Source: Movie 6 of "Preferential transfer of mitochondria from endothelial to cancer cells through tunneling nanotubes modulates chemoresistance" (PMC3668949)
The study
The authors co-culture human cancer cell lines with stromal cells (endothelial or mesenchymal stem cells) and use live confocal imaging to study tunneling nanotubes (TnTs), thin membrane bridges between cells that do not touch the substrate, and what role they play in contact between the two cell types.

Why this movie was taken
It follows a live co-culture of eGFP-expressing E4+ endothelial cells (green) and OVCAR3 ovarian cancer cells (no GFP). Membranes of all cells are stained with wheat germ agglutinin-Alexa Fluor 594 (WGA, red), which binds glycoconjugates; red can also appear on stained material inside cells. Single panel, confocal time-lapse, 59 frames about 1 min apart, about 1 h by the printed clock. The white arrow was added by the authors. No scale given. Unsure: the file's listed caption describes another recording (endothelial cells only, 40 min), which does not fit the frames or clock; the cancer line is therefore inferred.

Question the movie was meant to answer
What, if anything, happens over time at the thin connection between the two cells?

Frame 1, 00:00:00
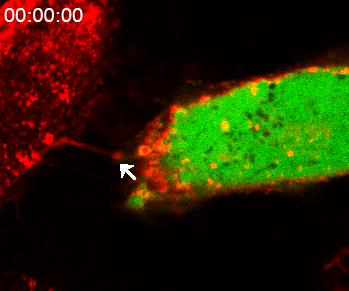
Two cell types meet here across a narrow gap. The endothelial cell makes cytosolic eGFP, while its neighbour, inferred to be an OVCAR3 cancer cell, makes none, so eGFP marks which cytoplasm belongs to whom. WGA binds sugars on the surface of both cells, and its puncta inside them are probably endosomes or other vesicles that took up labelled membrane. In other work, tunneling nanotubes are actin-supported membrane bridges, formed when a protrusion reaches another cell or when touching cells pull apart (PMC13237313), and they can carry vesicles and mitochondria. The movie asks whether this thread is stable and whether anything travels along it.

At the start, the cancer cell holds a thin, nearly straight WGA-labelled process toward the endothelial cell, rooted beside a bright WGA-rich spot and ending in a small swelling at the arrow. The swelling could be a protrusion tip or membrane cargo within a longer tube. A faint gap separates it from the endothelial edge, so continuity is unproven; the tube may simply leave the focal plane. The facing endothelial end is crowded with WGA-rich vesicles or folds and bears a small eGFP-containing bulge, which suggests active membrane there. No eGFP is evident in the shaft of the thread or in the cancer cell. A weak haze of it lies just beyond the swelling, but this could be glow from the endothelial cell, so cytoplasmic exchange is not yet shown.

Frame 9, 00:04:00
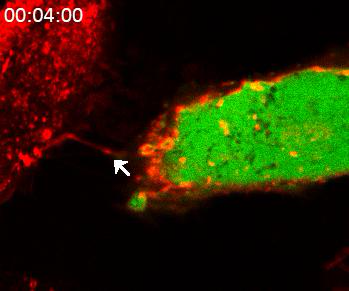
The thread persists, and its WGA-rich swelling starts moving toward the cancer cell. It stays near its starting place for about two and a half minutes, then covers about a fifth of the distance to the bend by 4 min. It leaves behind a short stretch of thread that carries both WGA and weak eGFP. That eGFP is stronger beside the swelling than nearer the endothelial edge, so it is probably not just glow from that cell; a small amount of endothelial cytoplasm may already lie on the outer thread. This favours cargo or a membrane bulge within a longer tube over a protrusion tip. A tip retracting and leaving a fine strand could look similar, and no eGFP is seen travelling, so transfer remains unproven. The thread stays straight, as expected if it is under tension.

In the facing endothelial end, WGA now outlines two clearer ring-like profiles, probably large endosomes or macropinosomes, or folds cut across. The eGFP-containing bulge becomes rounder and more distinct, so this edge is actively remodelling, but nothing visibly leaves it for the thread.

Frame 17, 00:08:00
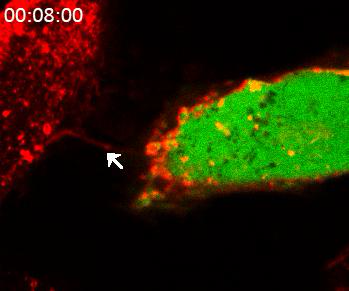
The swelling ends its first move by about 4.5 min, then holds its place on the thread for the rest of this interval. It also becomes fainter, perhaps through bleaching, a small focus change or loss of membrane. A move followed by a long pause fits stop-start cargo, a membrane bulge, or the blunt end of a thicker process.

Beyond the swelling, a very faint WGA-labelled strand now runs across the gap to the ring-like profile at the endothelial edge. The cancer cell and the endothelial cell therefore seem joined by one thread, although this cannot show whether its inside is open at both ends. In other work, tunneling nanotubes may be continuous or closed-ended, and shape alone cannot tell them from related protrusions (PMC13105407). The weak eGFP left behind the swelling fades by about 6 min, so it spreads, bleaches or leaves focus rather than visibly following the swelling.

The endothelial cell's rounded bulge shrinks and loses eGFP signal, leaving mainly WGA-rich puncta. This probably reflects a bleb-like protrusion being pulled back as cortical actomyosin rebuilds beneath it, though it could also have left the focal plane. The ring-like profiles nearby persist while changing shape, consistent with continuing membrane traffic or folding. No eGFP visibly enters the cancer cell.

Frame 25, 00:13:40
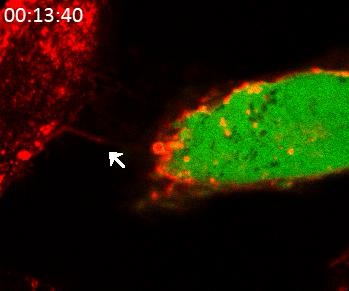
The swelling starts creeping toward the cancer cell again from about 9.5 min, more slowly than in its first move, and covers roughly an eighth of its remaining distance to the bend by 13:40. It is less distinct from the shaft than at the start but can still be followed as the bright end of the thread. The renewed motion fits cargo or a membrane bulge on a longer tube, or a thicker process drawing back along a fine tether. Very faint signal still runs on toward the endothelial cell's ring-like profile.

The cancer cell's rounded bend sharpens into a kink, with the inner stretch now lying close to the cell margin and the outer stretch still straight. This suggests that a tensed thread is pulling the cell edge into a small peak, though spreading of the margin beneath it could look similar. The WGA-rich compartment near the root gradually elongates toward the bend but does not visibly enter the thread.

The endothelial cell draws its facing edge back slightly and its lower protrusion thins to a few puncta, probably through cortical contraction. The thread survives this small retreat, and no eGFP visibly enters the cancer cell.

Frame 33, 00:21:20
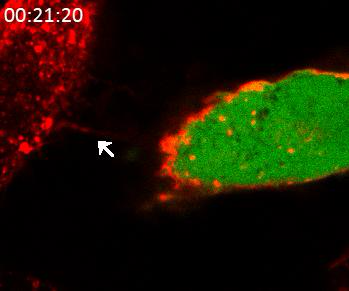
The brighter outer part of the thread moves back toward the cancer cell, covering about two-fifths of its remaining distance from the bend, with the quickest step at about 15–17 min and a pause between about 17 and 19 min. The WGA-rich bead at its end has now covered more than half of the way from its starting place to the bend, while a much fainter strand still reaches toward the endothelial cell. This favours cargo or a thickened stretch of membrane sliding along a longer tube, though a retracting tip that leaves a fine tether would look similar. Slow, stop-start movement could come from an actin motor or from membrane tension.

The endothelial cell keeps drawing back its facing edge, and the ring-like profiles merge visually into a compact WGA-rich fringe, probably through membrane folding and uptake. A faint eGFP patch becomes clearer in the gap, off the thread; it may be an out-of-focus protrusion or a shed fragment. No eGFP visibly enters the cancer cell.

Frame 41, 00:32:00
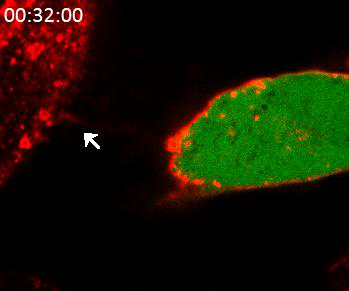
The brighter part of the thread keeps drawing back toward the cancer cell, slowly and in small steps: it shortens by about 25 min, nearly holds until about 30 min while dimming, then shortens again, ending as a short stub by the bend. The faint strand beyond it still points at the endothelial cell's WGA-rich tip. A membrane bulge or cargo creeping along a longer tube remains the simplest reading, but a retracting tip trailing a tether still fits. The WGA-rich compartment at the root elongates, splits into a small cluster, then compacts, probably as endosomes rearrange. Nothing visibly enters it from the thread.

The endothelial cell smooths its ruffled front into a thin, even WGA-labelled rim, leaving most folds at the tip facing the thread, and its lower protrusion shrinks, probably as cortical tension rises. The eGFP patch in the gap fades, possibly by leaving focus. A second faint strand from the cancer cell is visible around 27–28 min. No eGFP visibly appears in the cancer cell.

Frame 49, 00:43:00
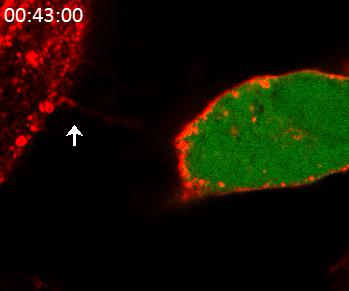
The sliding along the thread has largely stopped: the brighter segment stays a short cap at the kink, without visibly entering the cancer cell. The main movement is now at the thread's base, which shifts along the cancer cell's edge as that margin draws back, faster than earlier. The fainter strand beyond becomes easier to follow from about 36 min, running in a gentle curve most of the way to the endothelial cell. Because the cancer cell's vesicles sharpen too, a focus shift may explain part of this. It strengthens the case for a longer thread. The strand is lost before the endothelial edge, but image compression cuts it off there, so this gap is not evidence of a free end. A tether left by a retracting tip remains possible.

At the root, the WGA-rich cluster resolves into rounded, ring-like compartments, probably endosomes labelled on their limiting membrane. The second faint strand, higher on the cancer cell, reappears around 37–39 min.

The endothelial cell retracts its tip further and flattens the membrane-rich knob into a row of puncta, probably by cortical contraction and membrane uptake. The thread outlasts this retreat, and no eGFP visibly enters the cancer cell.

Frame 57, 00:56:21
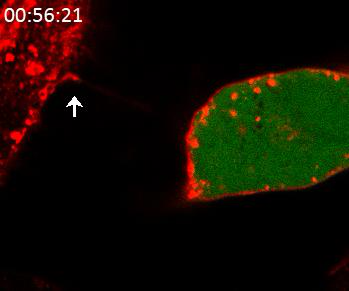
The thread survives to nearly the end of the hour, while the cancer cell's margin reshapes around its base. The kink shifts steadily along the cell edge, and the margin beside it draws back into a smooth concave arc. This probably reflects actomyosin contraction between anchored points, with the thread's base carried along by the moving cortex. The short bright cap thickens into a WGA-rich hook that blends with the margin, so the membrane or cargo gathered there may be joining the cell surface, though no discrete body is seen entering. At the root, the ring-like compartments spread into a row along the edge.

The strand swings with its base along its whole visible length and straightens as the endothelial cell retreats and blunts its front. Such free movement fits a thread held off the substrate, and its straightness suggests tension between two anchored ends. A faint thickening on the strand shifts outward, toward the endothelial cell, until about 51 min; this could be the strand stretching or cargo moving the other way, but it is too weak to follow further. The strand's WGA signal weakens by the end, through thinning, bleaching or focus, and is lost before the endothelial edge. The endothelial cell's puncta gather into larger patches along its rim, probably through membrane folding and uptake. A barely detectable eGFP trace at the hook's outer end is too weak to interpret, so the movie supports a persistent, mobile thread but not proven cytoplasmic transfer.

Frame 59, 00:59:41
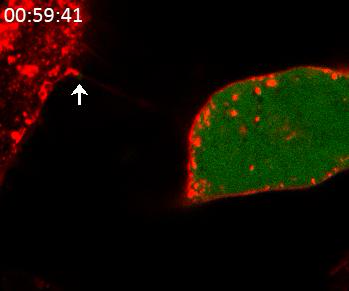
A trace of eGFP signal now sits at the base of the thread, just outside the WGA-rich hook on the cancer cell. It is barely detectable at 56 min, emerges by 58 min and is clearest at the end, above anything in the cancer cell itself, even though the endothelial eGFP has dimmed by more than half over the hour. Since only the endothelial cell makes eGFP, this could be a small packet of its cytoplasm carried along the thread, consistent with the weak eGFP beside the swelling in the first minutes. It was not followed continuously from the endothelial cell, so a captured fragment or weak autofluorescence remains possible, and no eGFP is seen inside the cancer cell.

The hook becomes a more discrete WGA-rich body, which weakens the idea that it was merging with the margin. The thread persists but is still lost before the endothelial edge. The endothelial cell keeps retreating slowly where it faces the thread, while its lower corner has nearly stopped and puncta there resolve into ring-like compartments, probably endosomes. The movie ends with possible delivery to the cancer cell's edge, not proven transfer.

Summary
The non-GFP cell, inferred to be an OVCAR3 cancer cell, holds a thin WGA-labelled thread toward an eGFP-expressing endothelial cell. WGA reports surface membrane and probably endocytosed membrane; eGFP reports endothelial cytoplasm. In other work, such threads are actin-supported.

At 0 min a membrane swelling sits well out along the thread. By about 4.5 min it has moved roughly a quarter of the way to the cancer cell, leaving behind a short stretch with weak eGFP that soon fades. It pauses until about 9.5 min, then draws back in slow steps, with pauses at about 17–19 and 25–30 min, and is a short cap near the base by 32–36 min. A fainter strand still reaches toward the endothelial cell. Meanwhile the endothelial cell retracts its ruffled end into a smooth, blunt rim, probably through cortical contraction and membrane uptake. The thread outlasts this retreat.

The thread's base shifts along the cancer cell's edge throughout, about twice as fast after 32 min, as the margin draws back and becomes concave, probably under actomyosin tension. By 58 to 60 min a faint trace of eGFP signal lies just outside the base.

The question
The movie answers this partly. The thread persists for the hour, and a WGA-rich swelling or thickened segment moves along it toward the cancer cell, as frames at 0, 8, 21 and 43 min show. A faint strand runs on from this segment to the endothelial edge at about 5 to 8 min, which favours cargo or a membrane bulge on a longer thread; a thick process retracting along a fine tether remains possible. Later the strand is lost before that edge, partly through image compression, but it stays straight while swinging, as if held at both ends. Weak eGFP beside the swelling in the first minutes and a trace at the base at 59:41 suggest that endothelial material reached the thread and perhaps the cancer cell's edge. Its journey was not followed continuously, and none is seen inside the cancer cell, so neither an open connection nor cytoplasmic transfer is proven.

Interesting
1. The thread's base travels along the cancer cell's edge, faster after 32 min, without visible detachment. Its anchor may ride on flowing cortex, or the margin may retract and reshape around it. The movement is clear; the cause is a guess. Imaging F-actin and myosin with and without blebbistatin would test it.

2. WGA-rich ring-like compartments remain clustered near the moving base and rearrange. This could be a local site of membrane uptake or supply for the thread. The proximity is fairly clear, its function uncertain. Rab5 and Rab11 reporters, plus a dynamin inhibitor, could separate these roles.

3. Many small spots that exclude eGFP in the endothelial cell at 0 min become fewer or less distinct by 60 min. They could be lipid droplets, vacuoles or other organelles changing under imaging or retraction stress. Confidence is low, since focus shifts and eGFP dimming reduce contrast. Z-stacks with organelle dyes and a low-light control would test this.

